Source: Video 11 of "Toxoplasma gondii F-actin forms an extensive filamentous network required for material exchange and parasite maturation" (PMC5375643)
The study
The authors express an actin chromobody, a single-chain camel antibody that binds F-actin, fused to a fluorescent tag in Toxoplasma gondii, a parasite that replicates inside a vacuole in its host cell. They use it to film parasite F-actin live.

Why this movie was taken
It is one of a pair of photobleaching (FRAP) movies; the other bleaches F-actin inside the parasite cytosol, this one the tubular, filamentous network outside the parasites, in the vacuole. Parasites stably express Cb-Emerald (chromobody fused to Emerald GFP), shown in grey; bright signal is chromobody bound to F-actin, while unbound chromobody gives a diffuse cytosolic glow. Host cells are human foreskin fibroblasts. Single panel, widefield microscope, 405 nm bleaching laser; the bleached region is not marked in the frames supplied. No drug is mentioned. The printed clock runs from 00:00 to 03:00, probably minutes:seconds, over 37 frames (about 5 s apart if so); the caption says 5 fps. Scale bar 5 µm.

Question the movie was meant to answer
Does fluorescence in the bleached part of the network change after bleaching, and if so, over what time?

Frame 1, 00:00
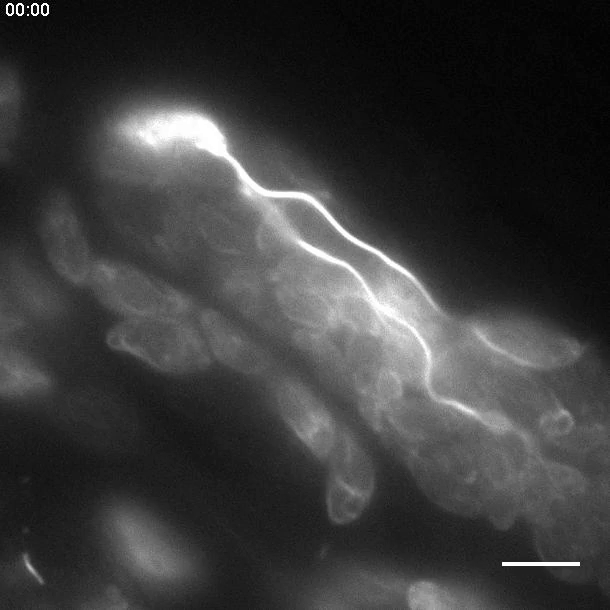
Toxoplasma tachyzoites divide inside a vacuole in the host fibroblast, and the parasites' own actin builds filaments both in their cytosol and in tubular extensions between them. From other work, this network joins parasites at their posterior ends and around the residual body left by division, supports exchange of material between them and synchronous replication, and is dismantled around egress.

Here the network is well assembled. Two long Cb-Emerald-positive cables, each traceable for more than 15 µm, run past several parasite lengths. One is continuous with an intense mass at the vacuole's edge, probably a dense accumulation of bundled F-actin, perhaps near a residual body. Their brightness suggests that many filaments are bundled in each. The crowded parasites show mainly a dimmer glow from unbound chromobody, with fainter rims and occasional curved lines; one bright arc lies along a parasite beyond the upper cable's visible end, but their connection is unresolved, since cables may leave focus.

No clear bleached gap interrupts the main cables, so this is probably the pre-bleach state. Bleaching will test whether fluorescent material re-enters the network. Recovery could reflect new actin assembly, filament movement along the tubule, or chromobody diffusing in and rebinding unchanged filaments, so fluorescence alone won't equal actin turnover.

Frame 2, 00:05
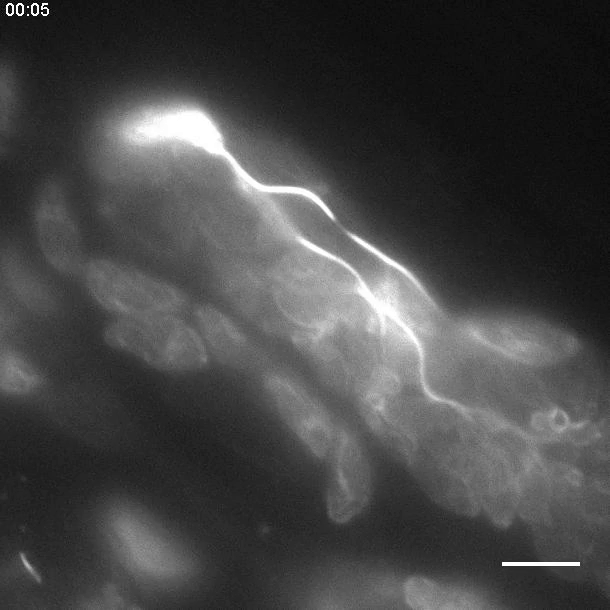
The upper cable now has a dark gap about 1.7 µm long, very probably the bleached spot: the 405 nm laser has destroyed Emerald there, while the actin itself probably remains. A faint thread, roughly an eighth as bright as before, still crosses the gap, and the two bright ends stay in line without recoiling. This favours an intact tubule over a severed one, although a laser cut in a slack cable can't be excluded from one frame. The gap's survival shows that chromobody from the bright neighbouring stretches has not fully replaced the bleached pool within at most 5 s by the clock.

The lower cable stays continuous and serves as a nearby unbleached reference. Its middle looks brighter and short side branches are clearer, but the empty area outside the host cell brightens too, so extra F-actin there is not shown: a raised background after the laser pulse and a small focus change explain it better. Parasites and both cables have shifted slightly since the previous frame, and the arc along the neighbouring parasite is dimmer, as loss of focus would make it.

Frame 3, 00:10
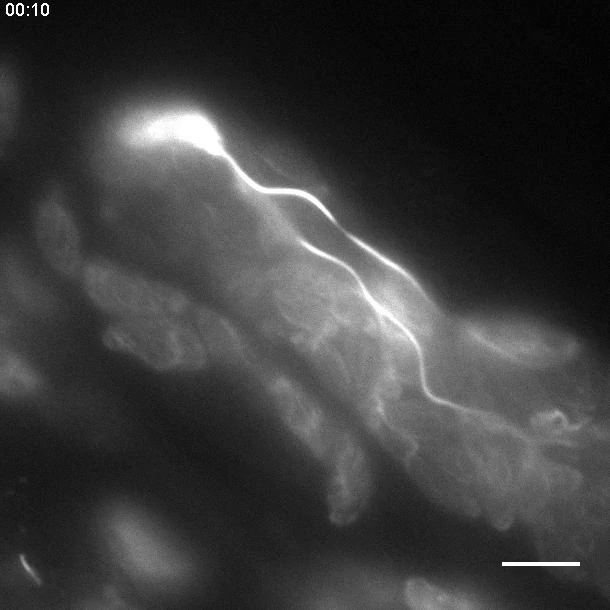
Labelled chromobody is probably beginning to re-enter the bleached stretch of the upper cable. The thread across the gap looks slightly brighter and joins the two flanks more smoothly, but it remains much thinner and dimmer than either of them, so recovery is at most slight about 5 s after the gap appeared. The gap keeps its place within what can be resolved and the ends still neither recoil nor swing apart, which further favours a bleached, intact tubule over a cut one. Over this single step no fast sliding of the filaments is evident. Chromobody exchange on existing filaments, local filament movement and new assembly all remain possible.

The lower cable's bright middle and side branches have faded again, making lasting bundling there unlikely. The whole field darkens by a similar amount, including the empty area outside the host cell, so this is mainly the raised background falling away, not actin leaving the cable. Parasite outlines also soften, so a focus shift may contribute to the small gain in the gap.

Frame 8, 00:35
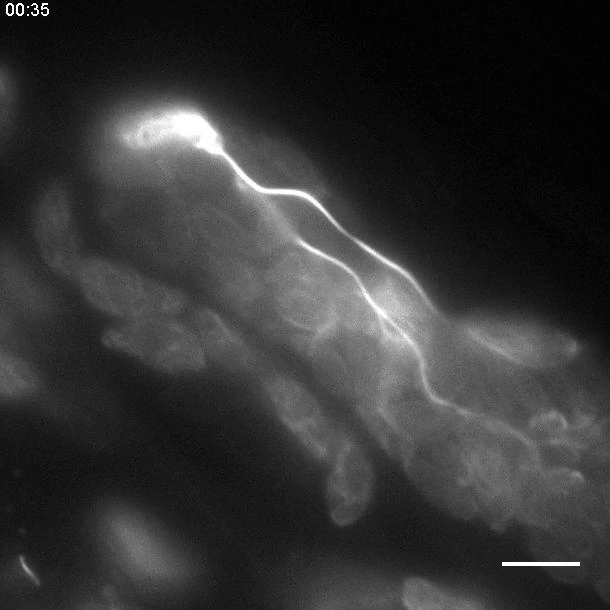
Fluorescent material is entering the bleached stretch of the upper cable mainly from the side of the F-actin mass, and recovery is only partial about 30 s after the gap appeared. The original bleached spot has regained roughly half of the neighbouring signal, but a thin, dark stretch remains just beyond it. That dark stretch has moved about 0.8 µm along the cable away from the mass, and its far edge has advanced by about 0.6 µm, while the cable's own bends stayed where they were. The cable is continuous, so a laser cut is unlikely.

The gap therefore did not simply fill in place. Its mass-side edge also softened into a gradient, so local exchange probably combines with a directional component: the bundle sliding along its own track, actin assembling from the mass side, or label carried along the tubule. One-sided diffusion from the larger bright reservoir could also contribute. In the parasite cytosol, actin flow in several directions has been described (PMC6744512); this movie cannot choose between the mechanisms.

The lower cable, which was not visibly bleached, changes shape. The sharp S-bend in its far half loosens and its outward bow moves in by about 0.5 µm, so slack is probably being taken up there, perhaps by shifting parasites or actomyosin tension.

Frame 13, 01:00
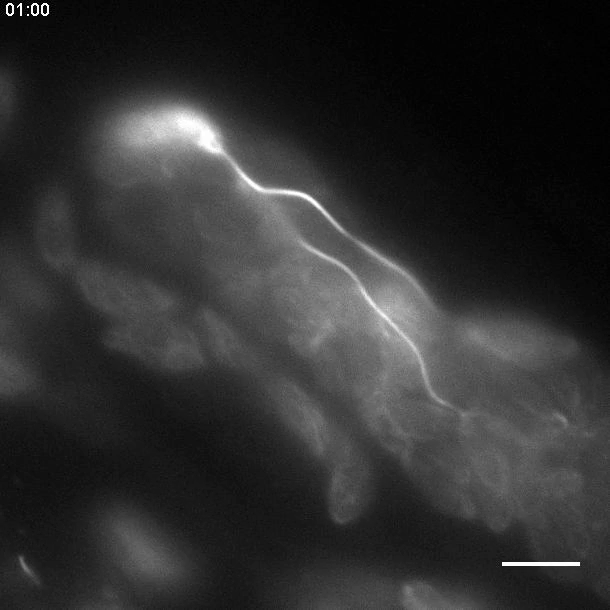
Recovery of the bleached stretch slows, and the upper cable still carries a visible thin, dark stretch about 55 s after the gap appeared. Its darkest point has only about 30% of the signal of the flank nearer the F-actin mass, allowing for the brightness before bleaching, and lies about 1 µm farther from the mass than it did at first. The original spot has risen further, to about 60% of that flank. The flank farther from the mass has dimmed, so the contrast on that side shrinks without any real gain. Bleached label spreading into this part of the cable could cause that, although the far cable also blurs.

The F-actin mass, lower cable and parasites dim too. Bleaching by the imaging light and focus drift probably explain this general loss better than network disassembly, especially as both cables remain continuous. The lower cable's faint far extension and side branches fade along with neighbouring detail, so they need not have retracted.

The upper cable's bends hold their positions, so the dark stretch has moved along a bundle whose shape barely changed. The lower cable keeps straightening: its sharp corner has become a shallow curve. A bundle can thus keep its outline while its label is redistributed, but this does not distinguish actin movement from chromobody exchange.

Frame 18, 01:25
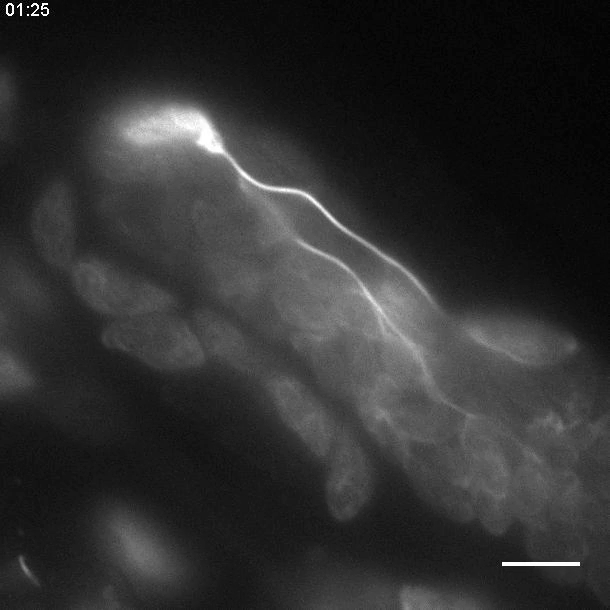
The dark stretch of the upper cable has largely filled, but most of this happens in one abrupt step between 01:00 and 01:05, not gradually. Its darkest point roughly doubles, from about 30% to nearly 60% of the flank nearer the F-actin mass, then hardly rises to 01:25. Parasite detail, cable position and background change sharply at the same step, more than between any other neighbouring frames since bleaching, so filming probably paused or refocused there and the clock may undercount the elapsed time. The cable now steps smoothly from a brighter stretch near the mass to a dimmer one beyond the bleached site. Exchange has therefore evened out most of the contrast, but its speed over this interval can't be read.

The upper cable also flexes. Its sharp bend near the F-actin mass gradually rounds into a shallower curve. Parasite movement, changing tension or actomyosin forces could each do this.

The lower cable's middle gradually shows a fork, clearest in the last 10 s. Two bundles may be separating there, but neighbouring parasites sharpen too and side branches were glimpsed here earlier, so an existing branch has more simply come into focus. A blurred band links this cable's near end to the upper cable, suggesting that the two are one branched network, through which chromobody could be shared.

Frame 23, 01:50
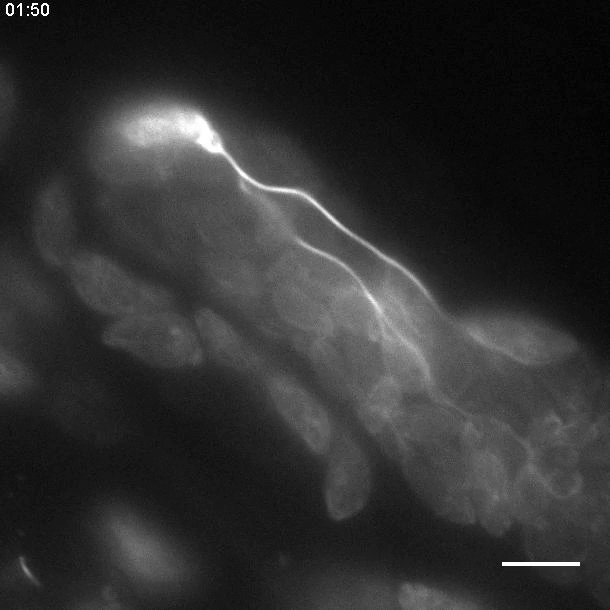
The bleached stretch of the upper cable stays filled, so exchange has probably reached a plateau: about 105 s after bleaching by the clock, no distinct gap stands out. The original site is now close to the flank nearer the F-actin mass, while the cable beyond it remains dimmer, at roughly 60–80% of that flank once its brightness before bleaching is allowed for. Some bleached label may have spread into this far part, though poorer focus there could also dim it. Both cables otherwise keep their courses and the upper one flexes little, so whatever molecules are swapping inside it, the bundle as a whole persists.

The network's connections become clearer. The lower cable's fork lasts through this interval while parasite outlines change focus, favouring a real branch over a passing focus effect, although I can't tell when it formed. Beyond the fork the cable looks broader and more diffuse, perhaps because bundles splay there or dip out of focus. A short spur leaves the upper cable toward the lower one, strengthening the case for a shared network. By the end, a faint thread may also run from the upper cable to the arc along the neighbouring parasite, but that link is too faint to be sure of. Such links could supply unbleached chromobody or actin, but no flow along them is visible.

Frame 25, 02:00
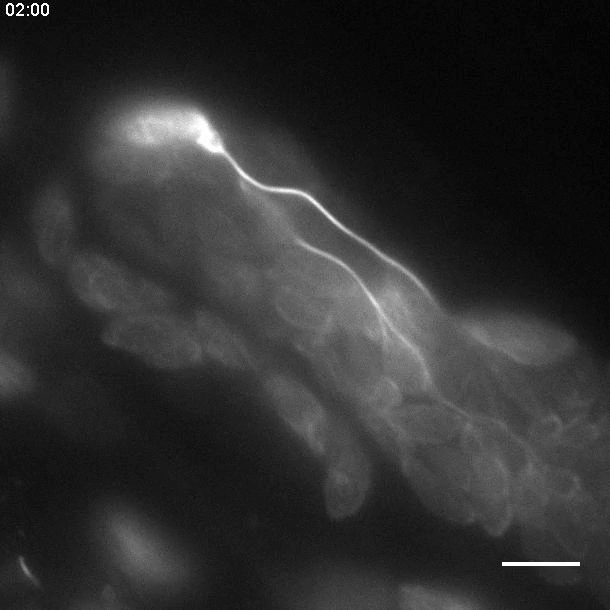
The refilled stretch of the upper cable holds its brightness relative to its flanks about 115 s after bleaching by the clock, grading from the brighter side near the F-actin mass to the dimmer far side, so the apparent plateau holds. The bundle keeps almost the same curve. Any molecular exchange within it is therefore no longer visible: bleached and fluorescent chromobody have probably mixed locally, and continued swapping would leave the signal unchanged.

The lower cable keeps its fork, now as a short side branch, supporting a real junction. The main bundle beyond it is narrow again and continues as a fine thread over the parasites toward the vacuole's far end. The earlier broadening was therefore more likely defocus than splaying. The thread's clarity need not mean growth, since rims and internal curved lines sharpen in some parasites while others blur.

The possible faint link between the upper cable and the neighbouring parasite's arc is not visible now, and the arc itself softens. Loss of focus explains this more simply than detachment.

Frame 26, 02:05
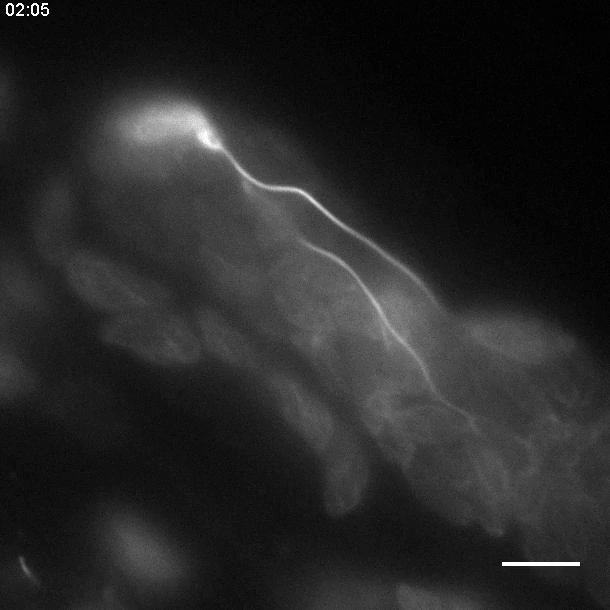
The network keeps its layout, but the scene jumps within these nominal 5 s. Signal falls in the F-actin mass, both cables, the parasites and also in the empty area outside the host cell, while the cables shift slightly and parasite rims and internal lines blur. A change in the recording, such as a pause, refocus or altered light or display level, explains this better than filament disassembly, which should dim neither the diffuse chromobody nor the empty background. This drop is too sudden for the slow bleaching seen earlier.

Both cables remain continuous, and the lower cable keeps its short side branch. No distinct gap reappears in the upper cable, although its refilled stretch and far part stay dimmer than the flank near the mass. The fine thread beyond the lower cable can be followed less far over the parasites, but it fades with the detail around it, so it has not necessarily retracted.

Where the upper cable enters the mass, its end now stands out as a small hook around a darker centre, probably a curled or folded bundle that stronger glare partly hid before. The spur leaving the upper cable remains visible and points along the blurred band toward the lower cable. That keeps a shared, branched network likely, although the join itself is still unresolved.

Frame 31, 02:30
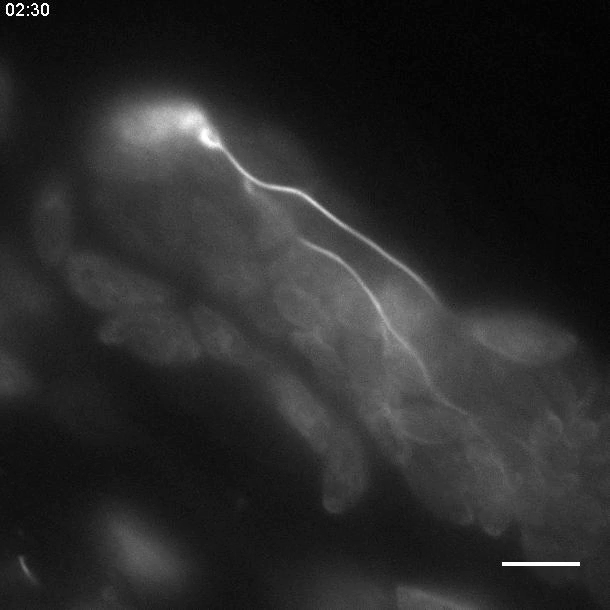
The upper cable remains one continuous, flexible bundle. The refilled stretch shows no distinct gap about 145 s after bleaching by the clock and keeps nearly the same brightness relative to its flanks, still grading to a dimmer far side. The apparent plateau holds, and chromobody exchange there, if it continues, barely changes the signal.

The cable's bend near the F-actin mass flattens over these 25 s, continuing the earlier rounding. Slow pulling by shifting parasites could do this, as could actomyosin force; the movie cannot separate them. The spur keeps its attachment at the bend, which favours a real branch point, though its join to the lower cable is still only a blurred band.

The hook at the cable's entry into the mass persists beside a second bright spot. The mass may therefore contain curled or folded bundles rather than a uniform deposit, but the hook was already present before this interval, so it does not show new assembly. The lower cable keeps its fork, and its fine far thread varies with parasite focus, giving no clear evidence of growth or retraction.

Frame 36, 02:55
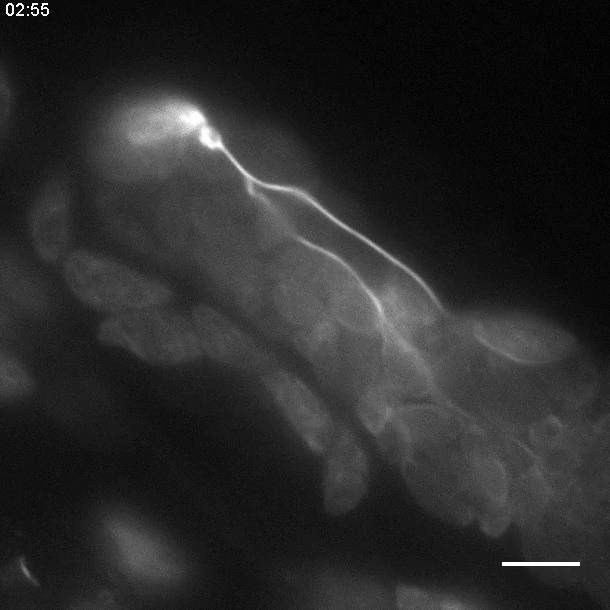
The upper cable's brightness evens out a little more along its length. The refilled stretch still shows no distinct gap about 170 s after bleaching by the clock, and its darkest part now has nearly three quarters of the signal of the flank near the F-actin mass, allowing for the brightness before bleaching. Much of this change comes late in the interval, when that flank dims and the far flank brightens, so shifting focus may account for it as well as slow mixing of label. The bundle barely flexes. The tubule has therefore kept its form while its fluorescent chromobody was largely replaced. Whether actin subunits or filaments also turned over remains open, because chromobody rebinding could restore fluorescence without actin turnover.

The arc along the neighbouring parasite returns gradually as that parasite's rim sharpens. This supports focus loss, rather than disassembly, as the reason it faded earlier. Its link to the upper cable is still unresolved, although the cable can now be followed slightly nearer to that parasite.

The lower cable keeps its fork but blurs beyond it, while fine threads sharpen over the more distant parasites. Different depths are therefore probably coming into focus, so neither splaying nor growth is shown. The spur at the upper cable's bend is clearer too, strengthening the case for a real branch, but its join to the lower cable is still blurred.

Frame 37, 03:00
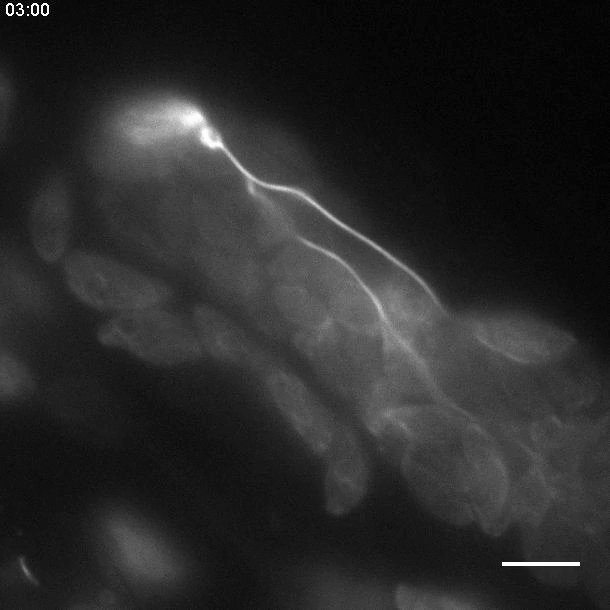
The network did not visibly reorganise in these last 5 s. The upper cable keeps its curve, hook and spur, and its refilled stretch shows no distinct gap about 175 s after bleaching by the clock.

The lower cable keeps its fork and narrows again beyond it, running as a cleaner line to the edge of a large rounded parasite group. Meanwhile the fine threads farther on and the neighbouring parasite's arc soften, while short lines inside and between other parasites sharpen. These opposite changes fit shifting focus rather than filament growth or loss.

The movie therefore answers its question: the bleached tubule regained fluorescence while the bundle persisted. Recovery was about half at the original spot within 30 s, and a dark stretch remained at 01:00, displaced about 1 µm away from the F-actin mass. It had largely filled by 01:05, across an abrupt jump in the recording that makes its timing uncertain, and the far cable stayed somewhat dimmer. The F-actin label is thus exchangeable, with a directional component pointing away from the mass. Chromobody exchange, bundle sliding and new actin assembly remain unseparated.

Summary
Intracellular Toxoplasma tachyzoites maintain F-actin in tubular extensions outside their cell bodies. In other work this network connects parasites within the vacuole and supports material exchange and synchronous replication (PMC6744512). Here, two long Cb-Emerald-positive cables run past several parasites, one continuous with a dense F-actin mass at the vacuole's edge (00:00).

By 00:05, a gap of about 1.7 µm marks the probable bleached site in the upper cable. A thread still crosses it and the ends do not recoil, so the tubule probably stayed intact. Fluorescent material then entered, mainly from the side of the mass, while the dark stretch moved about 1 µm away from the mass along a cable whose bends stayed in place. It was still visible at 01:00 and largely filled at 01:05. The bundle persisted while its label was replaced.

The upper cable's bend near the mass later rounded, and the lower cable's S-bend straightened, mostly in the first minute. The network dimmed overall, but parasite cytosol dimmed too, pointing to imaging bleaching and changes in recording rather than disassembly.

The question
Yes, fluorescence returns. The gap at 00:05 is barely brighter at 00:10. The original spot recovers to about half of the neighbouring signal by 00:35 and about 60% by 01:00. The displaced dark point still has only about 30% at 01:00, then nearly 60% at 01:05, with little change to 02:30 and a modest rise by 03:00. The far cable stays somewhat dimmer than the side near the mass.

The movie answers clearly that recovery occurs, but only partly how fast and how completely. Brightness, focus and position jump at 01:00–01:05 and 02:00–02:05, so filming may have paused or refocused and the clock may undercount time there. The bleached region is unmarked, the brightest cable is clipped in early frames, and the flanks dim. The travelling gap suggests a directional component, such as bundle sliding, assembly from the mass side or transport along the tubule. One-sided diffusion of chromobody could contribute, so actin turnover is not proven.

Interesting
The bleached mark travels. It shifts about 0.8 µm by 00:35 and about 1 µm by 01:00, away from the mass, while also becoming shallower. I am confident of the shift, not its cause. Bleaching several marks on one cable would tell sliding, which moves all marks alike, from diffusion; labelling actin itself would test assembly.

Both cables straighten. The lower cable's S-bend loosens mainly before 01:00, and the upper cable's bend rounds from about 01:00 to 03:00. Tension from shifting parasites or actomyosin could do this. Tracking curvature and parasite positions in 3D, with and without parasite myosin depletion, would separate these.

The network probably branches. The lower cable's fork is clear from 01:25 to 03:00, and a spur at the upper cable's bend points along a blurred band toward the lower cable. I am fairly confident of the fork, less so of the join. Volume imaging could resolve it; repeatedly bleaching one cable while monitoring the other would test exchange.

The dense mass contains structure. A hook and a second bright spot appear at the cable's entry (hook clear from 02:05 to 03:00). Folded bundles or an organising site near a residual body are possible; this is tentative, because glare may have hidden the hook earlier. Residual-body markers and local bleaching of the mass would help.

